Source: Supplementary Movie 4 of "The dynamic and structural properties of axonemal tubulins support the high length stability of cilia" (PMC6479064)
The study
The authors purify tubulin from the axonemes (core structures) of Chlamydomonas reinhardtii flagella and let it polymerise in a flow channel, to measure how axonemal microtubules grow and shrink. Bovine brain tubulin is the comparison.

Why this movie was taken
It is an example from the cell-free dynamic assay. Axonemal tubulin with GTP, at 28 °C, extends from GMPCPP-stabilised bovine brain microtubule seeds fixed to the coverslip by antibodies. Imaging is label-free interference reflection microscopy: microtubules look dark on a grey, grainy background, and no colour marks the seed or tells the two ends apart. In this assay a dimmer stretch is read as having fewer protofilaments. Single panel, one microtubule. The printed clock runs from 00:00 to 15:00 (read as min:s), 181 frames, about 5 s apart. A scale bar is drawn but its length is not given; the tubulin concentration and algal strain for this movie are not stated.

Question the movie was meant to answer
How do the length and appearance of each end of an axonemal microtubule change over time, and how steady are those changes?

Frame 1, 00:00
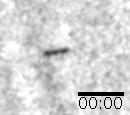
Tubulin dimers stack head to tail into protofilaments, which close side by side into a tube, the microtubule. Here the dimers come from Chlamydomonas axonemes, where they built long-lived doublet and central-pair microtubules. Stripped of the axoneme's other proteins, they can show what the tubulin does by itself. The template is a brain-tubulin seed held by antibodies; its GMPCPP hydrolyses very slowly, so it should persist while axonemal tubulin adds to both ends. Known from other work, the plus end usually grows faster than the minus end, and GTP hydrolysis after incorporation leaves a lattice that is stable only while a GTP-rich cap protects its tip. Losing the cap triggers catastrophe and rapid shortening; the seed can then nucleate regrowth. The movie asks how steadily each end grows, and whether tips stay complete tubes or thin to fewer protofilaments, which would look dimmer.

At clock zero the polymer is one short, straight rod, just over half the scale bar long, with similarly strong contrast along most of its length and no clear faint extension at either end. It is therefore probably the bare seed, or a seed with little growth, although unmarked axonemal lattice of full protofilament number would look the same. Neither polarity nor dynamics can be read from one frame.

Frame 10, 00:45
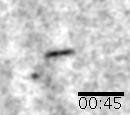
Axonemal tubulin has begun adding to one end of the seed. By about 00:10 to 00:15 a short, faint stretch extends beyond the strongly contrasted rod at its right-hand end. It creeps outward over the next 30 s, and at 00:45 looks nearly as dark as the rod, which is now about a tenth longer than at the start. The opposite end shows no extension beyond the frame-to-frame wobble of the whole rod.

The dim stretch suggests that a few protofilaments ran ahead as an incomplete tip, and that lagging ones then probably caught up and filled in the wall, so the lattice thickened while its leading edge moved little. The seed itself also gains contrast over these 45 s, by about a fifth to a third, and such a stable rod is not expected to add protofilaments. Focus, or the rod settling onto its antibodies, must therefore explain part of the darkening. The new stretch darkens more than the seed does, which still favours filling in, although a short tip changing height above the glass could look similar. Growth at one end only fits a faster plus end, but does not yet prove polarity. This new growth supports the earlier reading that the starting rod was mostly seed.

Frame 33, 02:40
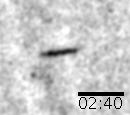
Axonemal tubulin is now adding to both ends of the seed, lengthening the polymer by over a quarter in under two minutes, to roughly four-fifths of the scale bar. Neither end grows steadily: length hardly changes from 00:45 to 01:05, the right end edges outward by 01:25, and most of the gain at both ends comes after 01:40. The left end's delayed start suggests that its first additions fell off as often as they stuck, until enough protofilaments were joined sideways to hold new dimers.

The right end gains roughly twice as much or more once field drift is allowed for, which fits a plus end there, but one short interval cannot settle polarity. Its earlier extension stays dark, supporting the idea that lagging protofilaments filled in the wall. By 02:40 the newest left stretch is clearly dimmer than the core, so that tip is probably tapered or incomplete, although a small height change could also dim it. No catastrophe is seen, consistent with both tips keeping protective GTP caps.

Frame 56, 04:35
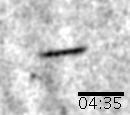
Axonemal tubulin is now adding almost entirely to the right end, while the left end has stalled. The polymer lengthens by nearly a quarter, to about the full scale bar. Measured against a nearby fixed speck, the right tip hardly moves until about 03:20, advances most between 03:20 and 04:15, then pauses again by 04:35. The left tip stays within its wobble, neither shrinking nor clearly extending.

This asymmetry strengthens the case that the right end is the plus end, although minus-end growth can also outlast a plus-end pause, so polarity is still unproven. The new right-hand lattice is nearly as dark as the core, so it probably has close to its full set of protofilaments, with only its last stretch fading into a possible taper. The left tip remains slightly dimmer, perhaps because missing protofilaments leave fewer stable sites for new dimers. Its stall without collapse suggests that binding and loss roughly balance there, without catastrophe.

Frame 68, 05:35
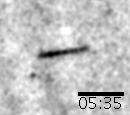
Axonemal tubulin extends the polymer only slightly over this minute, by less than a tenth, to just beyond the scale bar, while contrast along the lattice shifts more noticeably. The right tip stays paused until about 05:25 and most of its small advance appears at 05:35. The left tip creeps outward barely beyond its wobble, but its dim stretch darkens from about 04:45 and is now nearly as dark as the core, so lagging protofilaments have probably filled in the wall there.

From about 05:05 the right part of the polymer looks thinner and dimmer, including lattice that was nearly as dark as the core. Protofilaments may have been lost from one side without the tip retreating. Alternatively, this growth, probably unanchored beyond the seed, may have lifted off the glass; a slight tilt could explain both contrast changes. My earlier reading of near-complete lattice there is therefore less secure. Neither end undergoes catastrophe.

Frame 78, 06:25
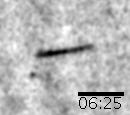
Axonemal tubulin is again adding to both ends, but in separate steps, lengthening the polymer by about a tenth, to nearly a quarter beyond the scale bar. The right tip makes about half its gain by 05:45, then creeps. The left tip advances mainly between 05:45 and 06:00, then stalls. The right end gains roughly twice as much, which again favours the plus end there without proving it.

The right stretch stays thinner and dimmer than the core, with about two-thirds of its contrast. Its persistence argues against a passing fluctuation. It is probably an incomplete lattice lengthening on leading protofilaments, although a steady tilt or lift off the glass would also dim it. If protofilaments are missing, their loss has not halted elongation. The newest left stretch is already nearly as dark as the core, so its wall probably fills in close behind the tip. Neither end undergoes catastrophe, so the sidewall change, if real, has not cost either tip its protection.

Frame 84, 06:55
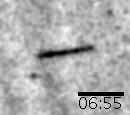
Both tips have paused, with axonemal tubulin binding and loss roughly balanced over these 30 s. Measured against the nearby fixed speck, neither tip moves by more than its usual wobble. Neither end undergoes catastrophe, so both have probably kept enough GTP-tubulin to stay protected while not elongating.

The lattice behind the right tip changes more than the tip itself. The part next to the seed gains about a quarter in contrast between 06:35 and 06:55, whereas the outer part gains little and keeps only about three-quarters of the core's contrast. The core is rendered fully black in places by now, which makes the rest look closer to it than it is. Lagging protofilaments may be filling in the wall during the pause, starting from the seed side, as suggested earlier for the left end. Refocusing, or the polymer settling toward the glass, could contribute, because background specks also sharpen at 06:55. This limited recovery only slightly weakens my 06:25 argument that persistent dimness meant missing protofilaments.

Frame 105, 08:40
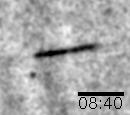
Axonemal tubulin is adding to both ends again, lengthening the polymer by about a tenth, to over a third beyond the scale bar. Measured against the nearby fixed speck, the right tip stays paused until about 07:10, then creeps outward through the rest of the interval without one dominant step. The left tip creeps outward until about 07:50, then stalls. By 08:40 a short, faint extension lies ahead of the dark right-hand lattice, probably a few leading protofilaments, though one frame cannot exclude tip motion or background.

The right-hand lattice darkens, most clearly by 08:05 to 08:20, so its wall has probably filled in, and the lasting loss I suggested at 06:25 now looks unlikely. A thinner, dimmer spot persists mid-polymer, close to the right edge of the starting rod, where a lattice defect could leave fewer protofilaments. Because lattice farther out is darker, a straight tilt cannot explain it, but a slight bow or the bright background there could. Neither end undergoes catastrophe.

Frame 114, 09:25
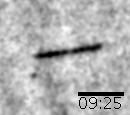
Axonemal tubulin is probably filling in the tapered right end here more than pushing its leading edge outward. The dark lattice gains about a tenth of the polymer's length, mostly by 08:50, covering the stretch where the faint extension lay at 08:40. That makes tip motion or background a less likely explanation for the extension, and favours leading protofilaments that lagging ones then joined. The last part stays dim and graded until about 09:00, then is dark and more abrupt by 09:10, while the outermost edge moves little. Blunting by lateral closure fits this, although settling toward the glass could add contrast.

The left tip stays within its wobble, so binding and loss roughly balance there. Neither end undergoes catastrophe.

The mid-polymer dim spot persists at a fixed distance from the nearby speck. It also follows the slight field drift while the bright background patch does not, weakly favouring a feature of the polymer, such as a lattice defect or local bow, over background.

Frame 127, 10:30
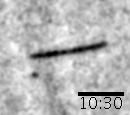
Axonemal tubulin is adding to both ends, lengthening the polymer by about an eighth, to roughly 1.7 scale bars. The right tip hardly moves until about 09:35, makes most of its advance by 10:10, then stalls by 10:20. The left tip creeps outward from about 09:30 and is still advancing at 10:30, after the right end has stopped. With the same tubulin reaching both ends, one stopping while the other continues suggests that each tip's own structure helps control growth, although their advances overlap for much of this minute.

The right end's new stretch is dim and graded at 09:45 to 10:10, then darkens by 10:20 while its edge holds nearly still, again as if leading protofilaments elongated first and laggards then filled in the wall. Settling toward the glass remains possible.

The left end gains about as much as the right, within the uncertainty of the drift correction, which weakens my case for the plus end on the right. The mid-polymer dim spot is now less distinct, so a permanent gap is less likely; lattice repair or flattening of a bow could explain this. Neither end undergoes catastrophe.

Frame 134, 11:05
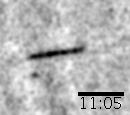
The right end has lost its protection: this is the movie's first catastrophe. Its tip holds still until 10:55, then retreats by nearly half a scale bar by 11:05, at a similar rate in both 5 s steps. Roughly ten seconds thus erases lattice that took minutes to build. Exposed GDP-tubulin is probably letting protofilaments peel apart and shed subunits. A faint haze beside the 11:05 tip could be splayed protofilaments, but tip motion or background would look similar.

Just beforehand, the last stretch changes from dark and blunt at 10:40 to thinner and dimmer at 10:50 to 10:55. Protofilament loss may have opened the tip without moving its edge, though lifting off the glass could also dim it. Earlier dim tips survived, so taper alone does not predict catastrophe.

The left tip creeps outward until about 10:50, then holds, so cap loss is local. In other work, catastrophe is commoner at plus ends, which weakly favours a plus end on the right.

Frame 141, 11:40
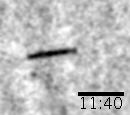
The right end stops shrinking almost as abruptly as it began. Its tip loses roughly another fifth of a scale bar by 11:10, then holds the same position relative to the nearby speck until 11:40, leaving a polymer just over one scale bar long. The haze beside the tip is also gone by 11:10, which fits splayed protofilaments ceasing to form, though it was seen only once.

The persistent GMPCPP seed could have stopped disassembly. However, summing the earlier gains at each end suggests that some axonemal lattice still lies beyond it, so a rescue short of the seed is perhaps likelier; without a seed marker this stays unproven. The last stretch remains dimmer than the core, near the earlier mid-polymer dim spot. It may be surviving lattice with fewer protofilaments, or a stretch slightly off the glass.

No regrowth follows within 30 s, so the tip is stable but adds little net tubulin. The left tip stays within its wobble, confirming that the catastrophe was local.

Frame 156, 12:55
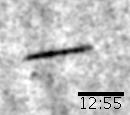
The right end has been rescued into the fastest growth of the movie so far, and axonemal tubulin lengthens the polymer by about a third, to over 1.4 scale bars. From 11:45 to 12:15 the right tip advances by just over a quarter of a scale bar in 30 s. That is six to seven times its average rate before the catastrophe and more than twice its fastest earlier 30 s. It then stops until about 12:35 and creeps on slowly. With the same tubulin in the channel, so brief a burst points to a change in the tip's structure. The surviving stub may have offered leading protofilaments, or exposed sides of protofilaments, along which dimers could be held from two directions; no such guide is visible ahead of the stub. The left tip gains only about a seventh as much, which favours the plus end on the right without proving it.

The lattice that ended dim at 11:40 darkens by about 12:05, during the burst, and the newly laid stretch darkens within about 15 s of the tip passing, so missing protofilaments probably filled in close behind it. From 12:40 a dim stretch again leads the dark wall. A small bright spot lies just ahead of it from about 12:05. This could be a protofilament extension raised off the glass, since contrast in this kind of imaging reverses with height, or a particle near the tip. No new catastrophe is seen.

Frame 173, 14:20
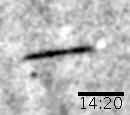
The right end fills in its wall more than it elongates: over 85 s the polymer gains only about a twentieth, to roughly 1.5 scale bars. The right tip is paused until 13:30, makes one small step by 13:45, then pauses again, and the left tip's slow creep barely exceeds its wobble. The fast burst after rescue has therefore given way to slow, interrupted growth.

The right-hand stretch, dim and tapered at 12:55, becomes darker and broader by 14:05 to 14:20, so lagging protofilaments have probably joined the leading ones. Settling toward the glass could look similar.

The bright spot just ahead of this tip grows much stronger from 13:40 and moves outward with the end of the polymer, staying close to its axis. A structure that keeps pace with the tip is more likely part of it than a free particle. It is probably a short extension, perhaps a few curved protofilaments, lifted far enough off the glass for its contrast to reverse. A particle carried on the tip is not excluded. The visible dark tip may therefore lie short of the true end.

A dimmer spot is again distinct about a third of the way in from the right end, roughly where one lay before catastrophe. This weakens my 10:30 suggestion of lattice repair; a variable bow or a lasting defect could explain it. Neither end undergoes catastrophe.

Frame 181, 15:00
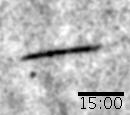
The right end of the microtubule has resumed elongating, as axonemal tubulin lengthens the polymer by about a tenth or slightly more, to roughly 1.7 scale bars, close to its length before the catastrophe. The right tip edges out by 14:35, hardly moves until 14:45, then makes its largest gain by 14:55. The bright spot ahead of it vanishes over that same step and a thin dark stretch takes over part of its place. A raised extension coming down to the glass would do exactly this, so some of the gain was probably polymer that already existed out of the dark range rather than new addition. Loss of a particle that had masked the tip would look similar. The left tip creeps outward by hardly more than its wobble.

The new right-hand stretch is thin and graded at 14:55 and darker at 15:00 with little advance. Leading protofilaments may be joined by others, but continued settling is at least as likely here. The mid-polymer dim spot is again less distinct, favouring a variable bow over a fixed defect.

Over 15 min, both ends grew unevenly, with advances and pauses; only the right, probably plus, end underwent catastrophe, once. It was rescued and then grew in the movie's fastest burst.

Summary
Axonemal tubulin adds to both ends of a stabilised seed, and GTP hydrolysis then makes the new lattice depend on a protective tip cap. The starting rod, probably mostly bare seed, is just over half a scale bar long at 00:00. Its right end begins growing by 00:15, and its left end clearly extends only after 01:40. Both grow unevenly, taking the polymer to about 1.1 scale bars at 05:35, over 1.3 at 08:40 and 1.7 at 10:30. The right tip often advances as a dim stretch that later darkens, perhaps as lagging protofilaments complete the wall. Between 10:55 and 11:10 the right end undergoes catastrophe, losing about two-thirds of a scale bar, while the left tip holds. Shrinkage stops abruptly and the tip rests until 11:40. It then regrows in a burst from 11:45 to 12:15, six to seven times faster than its average before the catastrophe, and returns to slow growth, reaching about 1.7 scale bars by 15:00. From about 12:05 to 14:50 a bright spot rides ahead of the right tip, probably a short extension raised off the glass. The faster, less stable right end is probably the plus end.

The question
The movie answers partly. It shows clearly that neither end changes steadily. The left end creeps and stalls, gaining nearly half a scale bar without catastrophe (compare 00:00, 11:40 and 15:00). The right end averages about 0.08 scale bar per minute before the catastrophe, shrinks at roughly 2.5 to 3 scale bars per minute, regrows at about 0.5 per minute for 30 s, then slows to near its earlier average. If the bar is 3 µm, as on the equal-length labelled bar in the study's bovine movie, these are about 0.24, 8 and 1.6 µm per minute. Its contrast also varies: it dims from 05:05, darkens by 08:05 to 08:20, and shows faint leading stretches at 08:40, 12:55 and 14:55. These changes fit varying protofilament number, but height above the glass also matters. Contrast reversal ahead of the tip suggests that the end does lift, and even the seed gains contrast in the first minute. Unmarked polarity, an unconfirmed scale and a single microtubule prevent firm end assignment or catastrophe frequencies.

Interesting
The regrowth burst is the movie's most unusual event. Tubulin supply did not visibly change, so the tip's structure probably did. Protofilaments surviving on the stub may have guided fast addition, and the dim stub darkened as the burst ran. A bovine end that regrew after catastrophe in the study's control movie showed no comparable burst. Confidence is moderate for the rate and low for the cause. In bovine brain microtubules, growth varies because GDP-tubulin exposed at the end transiently poisons it (PMC9064298), which could explain pauses here but not readily so large a burst. Faster imaging and cryo-electron tomography of ends just after rescue would test guidance.

The right end stopped shrinking with roughly 0.15 scale bar apparently left beyond the starting rod, close to a recurring dim spot near that rod's original edge. Rescue may have occurred at a GTP island or at a mismatch between seed and new lattice; lattice islands containing the slowly hydrolysed GMPCPP do promote rescue (PMC3260198). Confidence is low to moderate, since background or bowing could dim the spot. Labelled seeds would locate the boundary.

The bright spot strengthened from 13:40, moved out with the tip, and vanished at 14:55 as a thin dark stretch appeared. In another axonemal movie of the study, a tip switches between a dark curved extension and a bright continuation, so this is probably a curved or raised tip rather than a particle. Confidence is moderate. Fluorescent tubulin, whose signal does not reverse with height, would test it.

The right tip thinned at 10:50 to 10:55 without much retreat, just before catastrophe, although earlier thin tips survived. Thinning may permit cap loss without being sufficient. Confidence is low, with one event; EB protein reporting the cap at many ends would test this.

